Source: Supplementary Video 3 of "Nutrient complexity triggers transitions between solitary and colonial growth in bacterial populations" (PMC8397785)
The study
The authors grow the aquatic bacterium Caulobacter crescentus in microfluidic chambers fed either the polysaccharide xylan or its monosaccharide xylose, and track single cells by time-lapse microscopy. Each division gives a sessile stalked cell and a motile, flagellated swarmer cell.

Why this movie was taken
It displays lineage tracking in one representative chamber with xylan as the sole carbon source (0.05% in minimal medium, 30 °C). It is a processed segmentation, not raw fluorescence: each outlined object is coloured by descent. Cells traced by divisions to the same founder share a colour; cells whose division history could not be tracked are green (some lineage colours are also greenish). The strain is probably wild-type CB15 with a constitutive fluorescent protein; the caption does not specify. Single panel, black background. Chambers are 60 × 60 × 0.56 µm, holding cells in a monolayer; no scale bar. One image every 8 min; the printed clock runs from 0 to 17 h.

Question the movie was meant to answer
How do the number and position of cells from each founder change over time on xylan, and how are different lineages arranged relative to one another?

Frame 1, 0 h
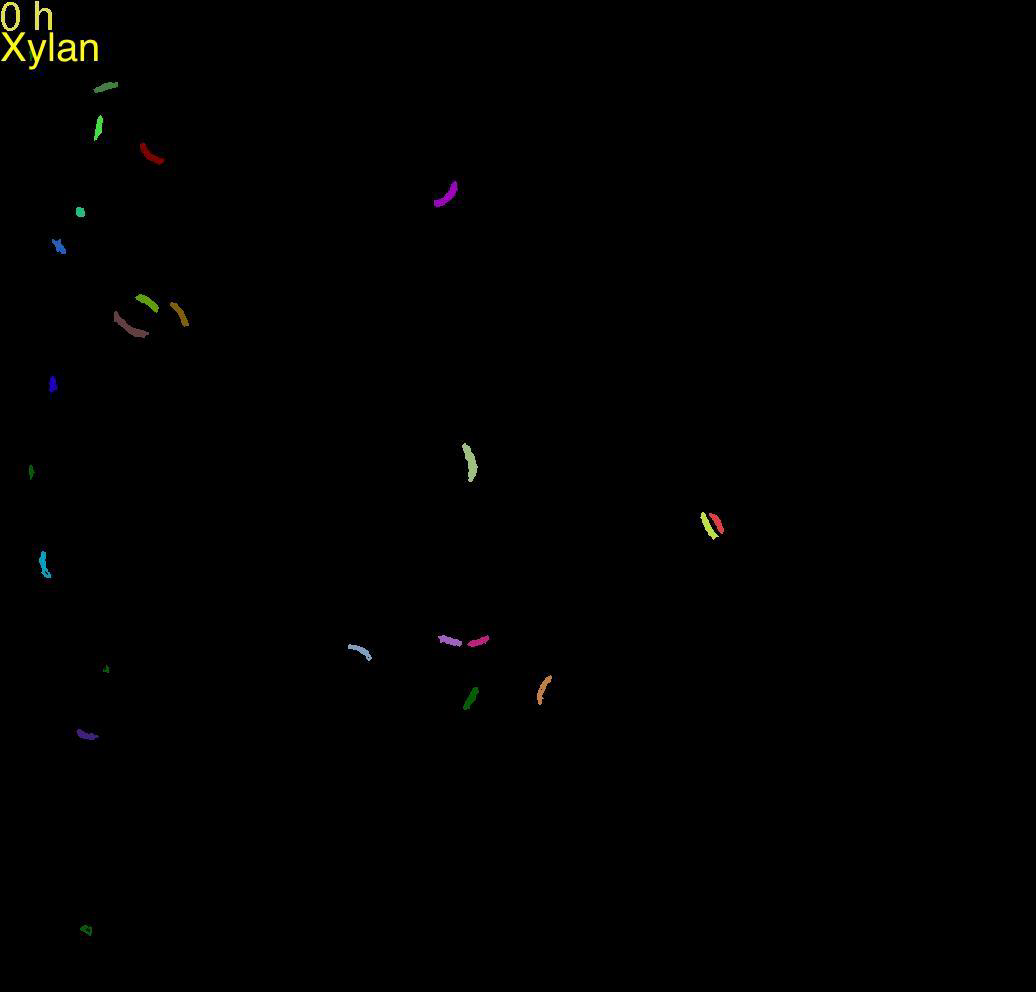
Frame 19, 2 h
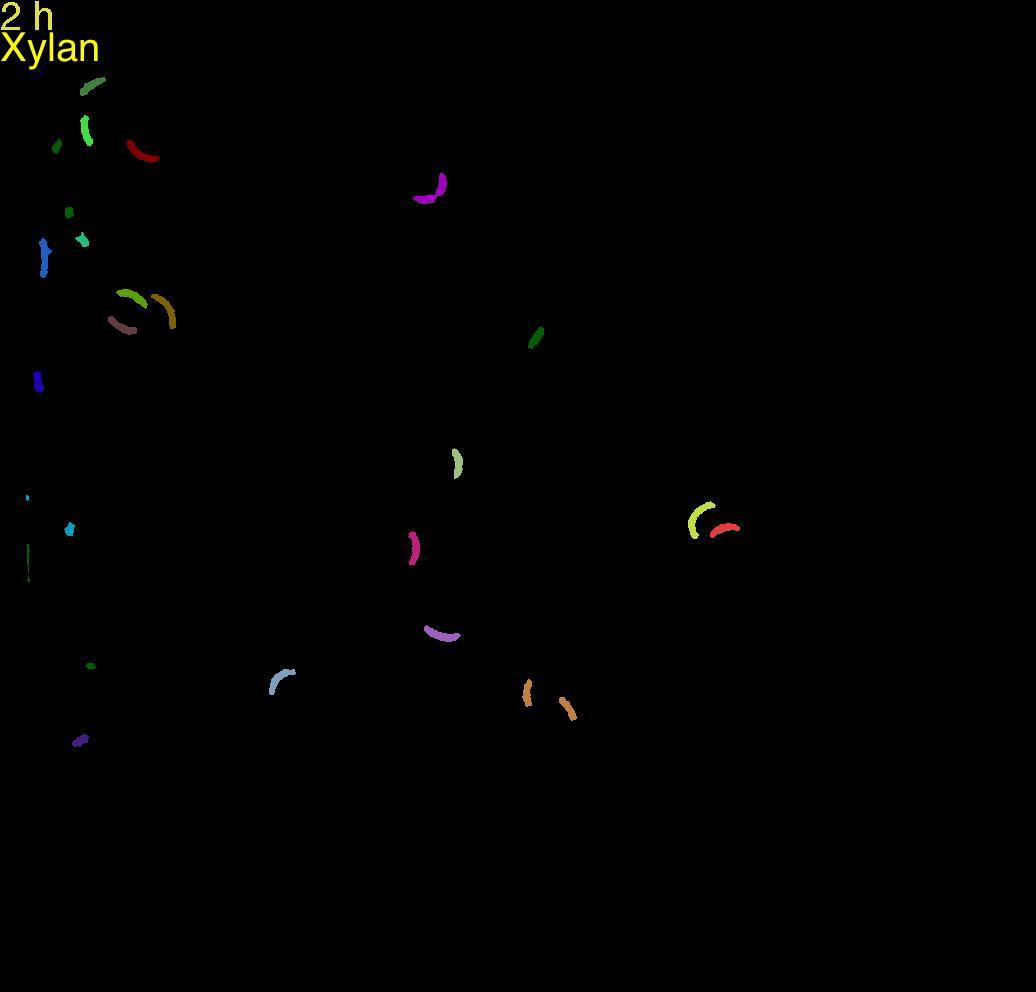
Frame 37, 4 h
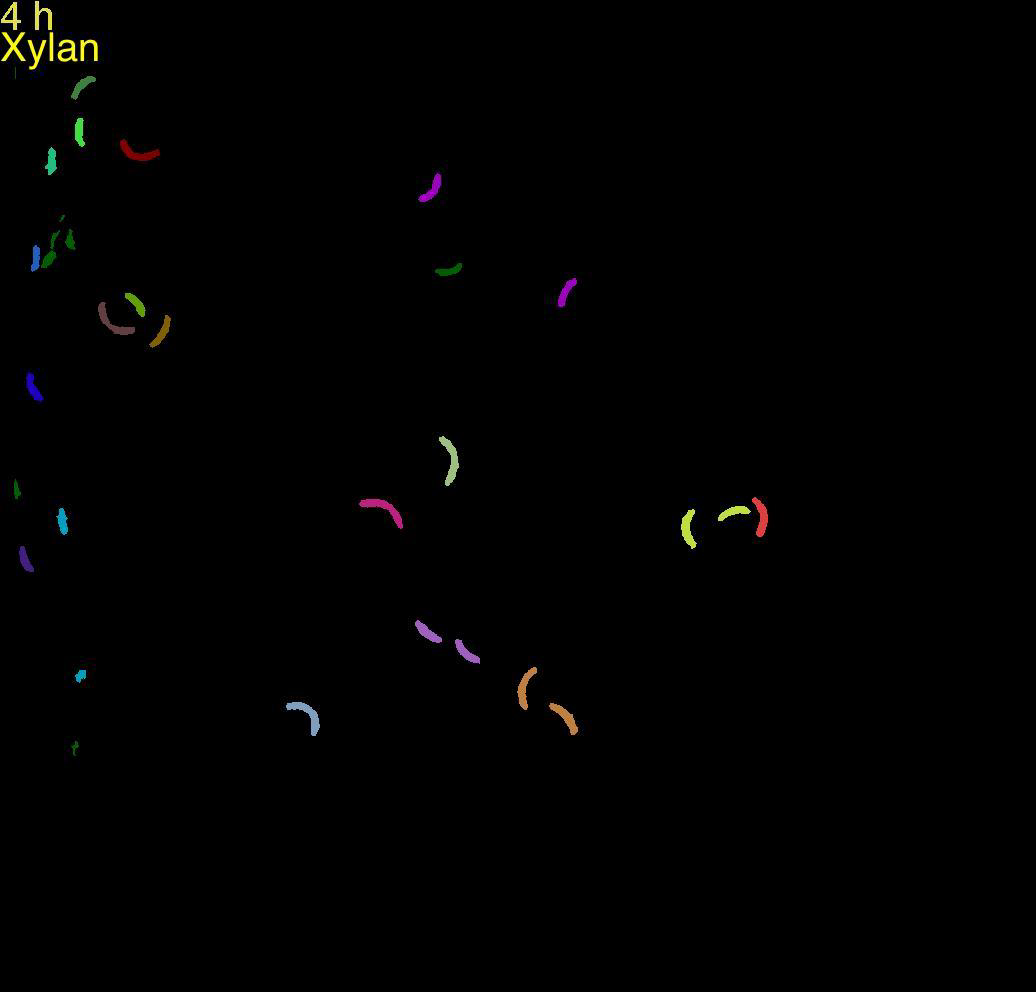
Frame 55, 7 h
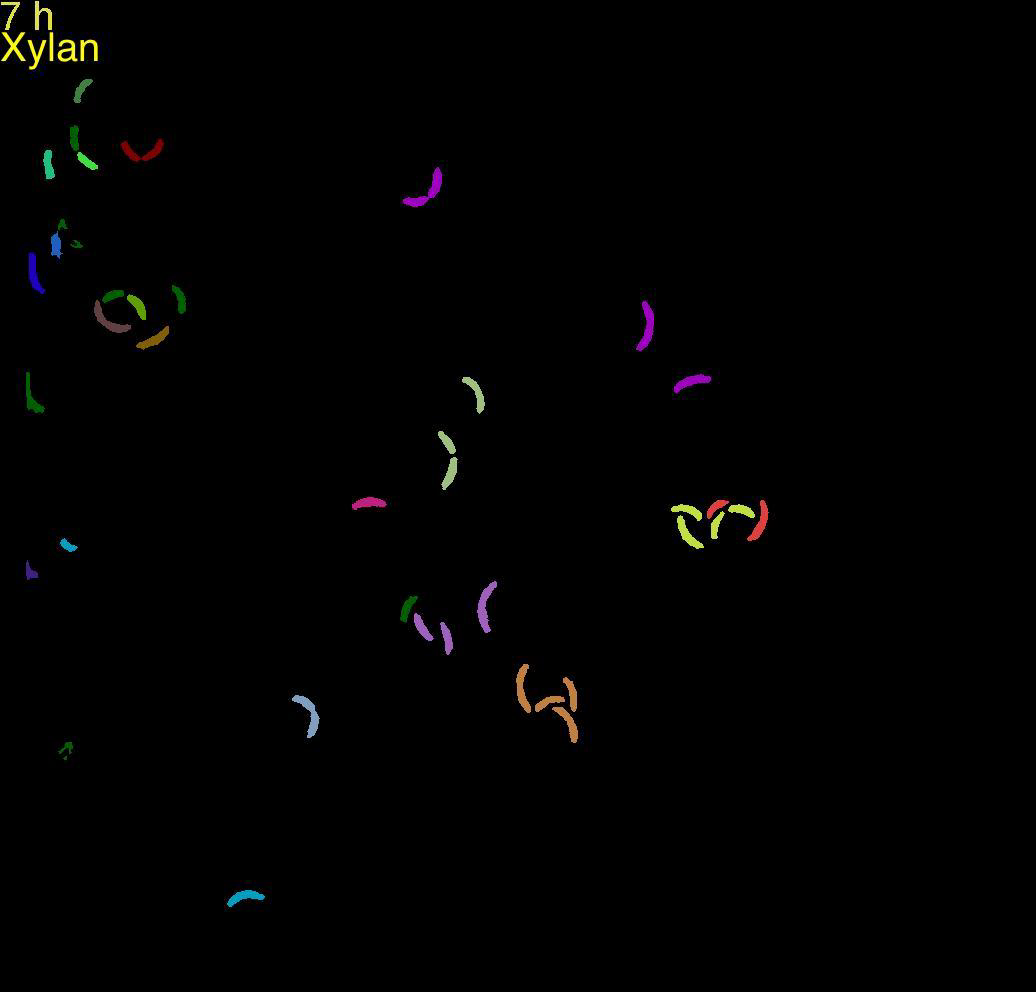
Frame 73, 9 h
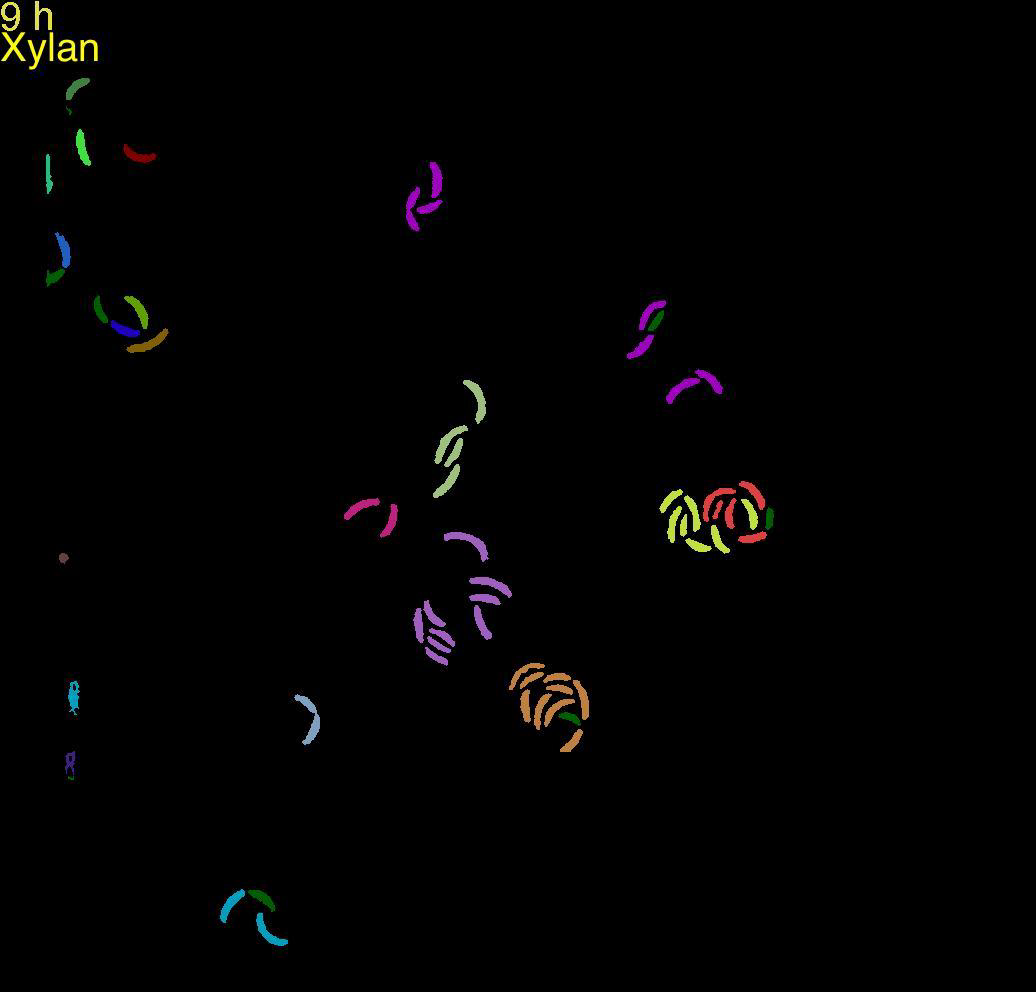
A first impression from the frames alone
Division cycles shorten after the first hours even in cells with few or no neighbours. Seen: the lower central founder's daughters appear near frame 12 and divide only around 42-47, about 4 h later, but their next divisions follow within roughly 2 h. The pale and neighbouring central cells also have long first cycles, roughly 3 h or more, and shorter later ones. The lower isolated founder shortens near frame 40-44, again near 59 and near 75, and its last two solitary intervals are shorter still. Inference: because lone cells speed up too, the early slow phase may be adaptation, such as induction of xylanases, transporters or xylose metabolism, rather than lack of neighbours. A chamber-wide rise in products is an alternative. This would separate growth rate from retention.

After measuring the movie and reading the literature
Lone bacteria start slowly, then speed up
In one xylan chamber, all five Caulobacter lineages that could be followed with very few neighbours grew slowly at first and faster later, and all five founders in a xylose chamber did the same, so the slow start is not special to xylan and probably reflects recovery from the change of medium.

What this cannot settle comes first. No movie has preadapted inocula, a gene reporter or several starting densities, so the cause of the slow start is inferred, and chamber-wide cell number cannot be separated from time in one chamber.

The observation holds. On xylan, a polymer digested outside the cell, the authors argue that growth improves with company. Yet in this chamber 5 of 5 lineages with very few neighbours in both periods grow faster later than early; two of these are strictly solitary in both. The lower isolated founder takes at least 5.3 h to divide, then 2.0, 2.4 and 1.5 h; the lone central cell at least 5.1, then 1.7, 2.1 and 1.5 h. A dark red cell near the left, almost alone to the end, goes from 0.08 to 0.21, 0.32 and 0.38 per hour. Elongation itself speeds up, so cells are not just dividing smaller. The shortening is not steady, and some second cycles last nearly 3 h.

The xylose control narrows the explanation. All 5 founders in Video 2 start slowly and later grow about 1.5 to 3 times faster, with no xylan present. That meets the reader's own refutation of a xylan-specific cause. Inocula came from dense rich-medium cultures moved to minimal medium, and the paper's batch culture on xylose is also slow to rise. A lag common to both sugars is the best reading. Which process limits it, including induction of xylose use, is untested.

Several measurements pull the other way. With lineages as the unit, time has only a small effect in the first 9 h (95% 0.0005 to 0.0175) and local neighbours none detectable, but the two are correlated. The dark red cell lags behind colonies at 7-11 h. After a xylose-to-xylan switch growth does not drop at once, but later tracks fall to 0.36 per hour. In the xylose-to-xylose movie solitary growth declines.

The paper already plots the rise on both sugars (Fig. 3a,b), and the legend of Supplementary Fig. 7 gives birth-time correlations of 0.85 and 0.71; its plots could not be opened. It reads the xylan rise as density, supported by an ANCOVA across nine chambers. What remains new is small: lone cells show the rise, so part of it need not be company. Retention of daughters is untouched.

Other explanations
1. Xylan-specific induction (xylanase, transporters): about 10% as main cause. Against: the same early slowness in 5 of 5 xylose founders, which was the reader's own refutation. SV10 (xylose to xylan; 0-1 neighbours): median 0.395/h before (12 tracks), 0.507 for starts at fr 20-32 (11), 0.356 for starts at fr 37 or later (11). No immediate lag, although Fig. 4 shows negligible xylanase in xylose-grown cells. Counting against my reading: the late fall to 0.356 leaves a delayed xylan cost possible. Induction of xylose metabolism, needed on both sugars, is untested and could be part of the lag.

2. Lack of LOCAL neighbours: about 10%. Against: 5 of 5 few-neighbour lineages accelerate and the local term is near zero. For: dark red lags behind colonies at fr 56-86.

3. Chamber-wide cell number or breakdown products: about 10-15% on xylan. It cannot be separated from time in one chamber. Against: it does not explain xylose, where few cells were present (5 measured at the start), and dark red and slate recover hours apart.

4. Swarmer first cycle: contributes. Slate and pink roam until about frame 25. Not sufficient: slate stays at about 0.17/h once stationary, and both orange daughters are slow.

5. Artefact: low. Dim first frames in SV2 inflate fr 1-10 growth, so that opening is not interpreted; division times are unaffected.

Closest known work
Nearest: PMC8397785 (source, opened). Same: single-cell growth rises with birth time and cell number on both sugars. Left as new: the rise within few-neighbour lineages (5 of 5 on xylan) and the lack of a local-neighbour effect at matched time, in one chamber.
PMC10119383 (opened, passages): Vibrio on alginate, growth binned by birth time and plotted against chamber cell number; same coupling of time and number, no lone-cell test found in the passages.
PMC11474046 (opened, passages): G1 growth slowdown in Caulobacter swarmers at steady state; explains part of a first swarmer cycle.
PMC3640066 and PMC4822139 (not opened, search openings only): single-cell lag in E. coli after a sugar shift and after stationary phase; the same general kind.
Seven searches made.

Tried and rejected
Xylan-specific induction as main cause: rejected on the xylose control. "No slowdown after the SV10 switch": narrowed to no immediate slowdown, because late tracks fall to 0.356/h. The first regression (time +0.0126) treated tracks as independent; replaced by the lineage-clustered fit, whose time effect is weaker. Fast growth in fr 1-10: not interpreted, frame brightness. Left-side lineages, first excluded, were checked: dark red, olive, ochre and brown all speed up; light green and mid-green have noisy masks, and mid-green stays slow (0.05-0.09/h) until about frame 92, so lag length varies widely. Two fit windows in SV2 spanning a division were discarded. SV11 and SV12 cannot test the lag; SV12's decline was not explained.

